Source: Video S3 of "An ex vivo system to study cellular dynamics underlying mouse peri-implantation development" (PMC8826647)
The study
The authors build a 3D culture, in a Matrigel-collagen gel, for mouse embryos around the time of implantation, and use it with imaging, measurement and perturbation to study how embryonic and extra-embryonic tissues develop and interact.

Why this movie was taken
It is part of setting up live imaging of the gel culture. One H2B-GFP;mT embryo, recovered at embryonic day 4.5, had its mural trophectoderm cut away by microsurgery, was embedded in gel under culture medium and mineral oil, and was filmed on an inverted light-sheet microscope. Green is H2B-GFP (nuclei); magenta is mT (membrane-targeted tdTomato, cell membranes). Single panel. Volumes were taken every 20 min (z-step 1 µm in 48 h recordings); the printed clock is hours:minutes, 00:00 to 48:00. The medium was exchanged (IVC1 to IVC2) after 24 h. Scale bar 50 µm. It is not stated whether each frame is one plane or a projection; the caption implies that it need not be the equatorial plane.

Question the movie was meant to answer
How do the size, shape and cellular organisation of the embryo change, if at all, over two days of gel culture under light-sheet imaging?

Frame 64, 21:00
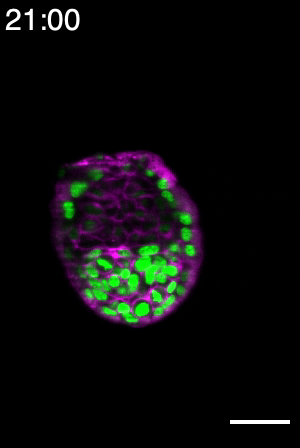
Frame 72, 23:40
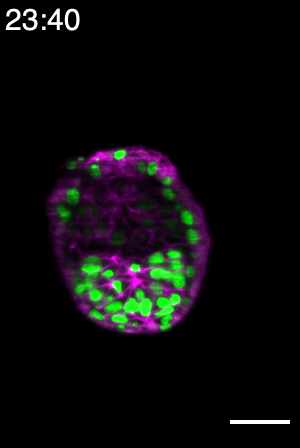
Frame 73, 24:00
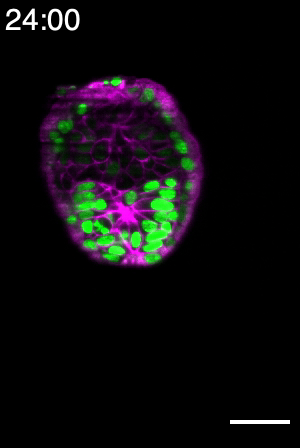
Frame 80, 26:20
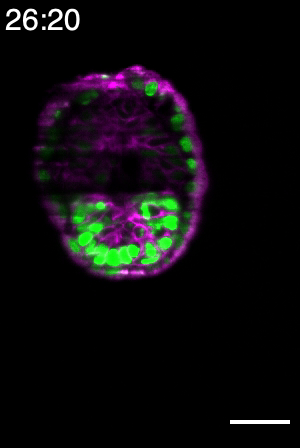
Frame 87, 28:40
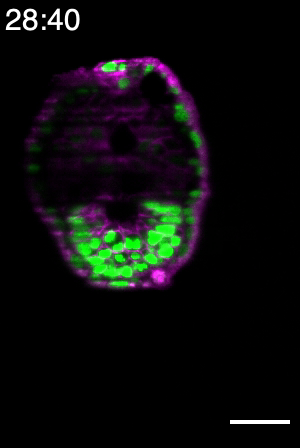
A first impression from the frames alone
The extra-embryonic block forms its own rosette-like centre and cavitates at more than one site. Seen: cell borders fan around an mT-rich convergence from about 24:00. A round hole opens there by 26:40, a separate pocket appears near the epiblast from 26:20, and the two seem to touch at 27:40-28:00. Known: polarity inversion with an inward apical domain has been reported for this lineage. Inference: this tissue may self-organise its lumens in parallel with the epiblast, with spaces joining later, instead of being hollowed from the epiblast side. Lineage is assigned by position only.

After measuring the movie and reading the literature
Placenta-side tissue opens its own internal spaces
In one cultured mouse embryo, seen in one plane, the tissue that will help form the placenta gathers its cell borders around a centre and opens a hole there at about the time the embryo-forming tissue opens its cavity, which fits what was already reported from fixed embryos in 2014.

First, what could not be tested: whether the spaces are separate in 3D, whether their walls are apical, and whether the upper one needs the epiblast. The movie shows one plane of one embryo without apical or lineage markers.

Around implantation the mouse epiblast forms a rosette and opens a lumen. The question is whether the neighbouring extra-embryonic ectoderm (ExE) makes its own centre and spaces. In this plane it appears to. Cell borders in the upper block fan around one point, already at about 23:00 in the same embryo in Video S5, before the medium exchange. Radial order at that point averages 0.04 in frames 52-67 and climbs to 0.55 at frame 78, above both side controls in 6 of 6 frames 73-78; the epiblast rosette reaches 0.59. The centre was chosen by eye. A stricter free-centre test beat its null in only 2 of 9 frames 73-81, though in 6 of 6 frames 67-72, so the fan is moderate evidence.

At 26:20 a pocket appears on the ExE side of the boundary. At 26:40 a round hole opens where the borders converged, with an epiblast lumen seen about 55 um away in the same frame. The hole is dark against its own row, so it is no stripe. A membrane barrier separates it from the pocket in 8 of 10 frames; in the other 2 (27:40-28:00) they are open to each other. The hole later shrinks in plane while an off-centre space enlarges. The pocket and epiblast lumen cannot be told apart reliably because a stripe crosses the gap. Safe count: two spaces in this plane, one mid-ExE and one at the boundary.

The best explanation is ordinary egg-cylinder cavitation. The nearest paper opened reports an ExE space at E5.25-E5.5, formed much like the epiblast's and joined to it by E5.75 (PMC3991392). ExE polarity turns inward, and trophoblast stem cells alone form lumens (PMC10157138). Parallel lumens that join later are therefore already in print; this movie fits that and does not prove it.

The source paper analyses epiblast rosettes and a lumen at the ExE-EPI boundary. In the passages and Figures 3, 5, 6, 7 and S5 viewed, the ExE fan and hole are not described; Figure 5B skips the 26-28 h window. Figure 7J, another embryo, has a faint unmarked dark spot in the ExE.

What is left as new is small: live timing in one embryo, and a one-frame hint that the boundary space opens first on the ExE side. The other movies opened give no independent test.

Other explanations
1. One branching cavity cut by a changing plane. FOR: open in 2 of 10 frames then separate again; pocket and epiblast lumen hardly separated. AGAINST: the upper hole opens at a pre-existing convergence and is walled in 3 of 3 frames 81-83. About 25% for hole versus pocket, about 60% for pocket versus epiblast lumen. 2. Upper hole opened by the epiblast lumen invading. AGAINST: about 55 um away in the frame where the epiblast lumen is first seen. About 10%, because another plane could connect them. 3. Stripe, bleaching or rendering artefact. FOR: real stripes, weak mT. AGAINST: dark floor against row median, persistence from frame 81 to 91. Below 3% for the upper hole; about 15% for the frame 80 pocket outline. 4. Dying or swollen cell, or culture vacuole. FOR: off-axis spaces appear later, and the hole shrinks. AGAINST: central position, preceding fan. About 10%. 5. Medium exchange at 24:00. FOR: image jump at frames 72-73. AGAINST for the fan: present at 22:20-23:20. About 5% for the fan; effect on hole timing untested. Rivals are not mutually exclusive.

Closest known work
Nearest opened: PMC3991392: ExE at E5.25-E5.5 develops its own podocalyxin-coated space, formed similarly to the epiblast's, and the cavities join at E5.75. Same: the core claim. Differs: described with markers in staged embryos in the passage read, against one live embryo without markers here. Left as new: only live timing in one embryo. PMC10157138 (opened): ExE polarity inversion, trophoblast stem cell clusters form a lumen alone, time-lapse shows apical actin in the ExE centre. Differs: the passages read do not time several ExE holes. PMC8185375 (opened): cites Christodoulou 2018 for basement-membrane-dependent lumenogenesis in the ExE. PMC6686005 (opened): ExE folding. PMC13046470 (opened): epiblast alignment and lumen position. NOT opened: Christodoulou 2018 Nat Cell Biol, on multiple rosettes after implantation (not returned by); from memory it covers ExE rosettes and cavity fusion, a lead that would reduce novelty further.

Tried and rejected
Free-centre radial search discriminates poorly: its reflected null is high, and even the epiblast beats it by only 0.02-0.12; the fixed-centre measure was run after it, with a centre picked from the images. My first report wrongly said the epiblast did not beat that null; corrected here. The automatic boundary row in a check jumped between frames, so its offsets were used only to recover absolute y. The automatic hole list also picks up stripes and lateral gaps; only central objects seen by eye were counted. A check failed on the scale bar. Medium exchange rejected as cause of the fan only.

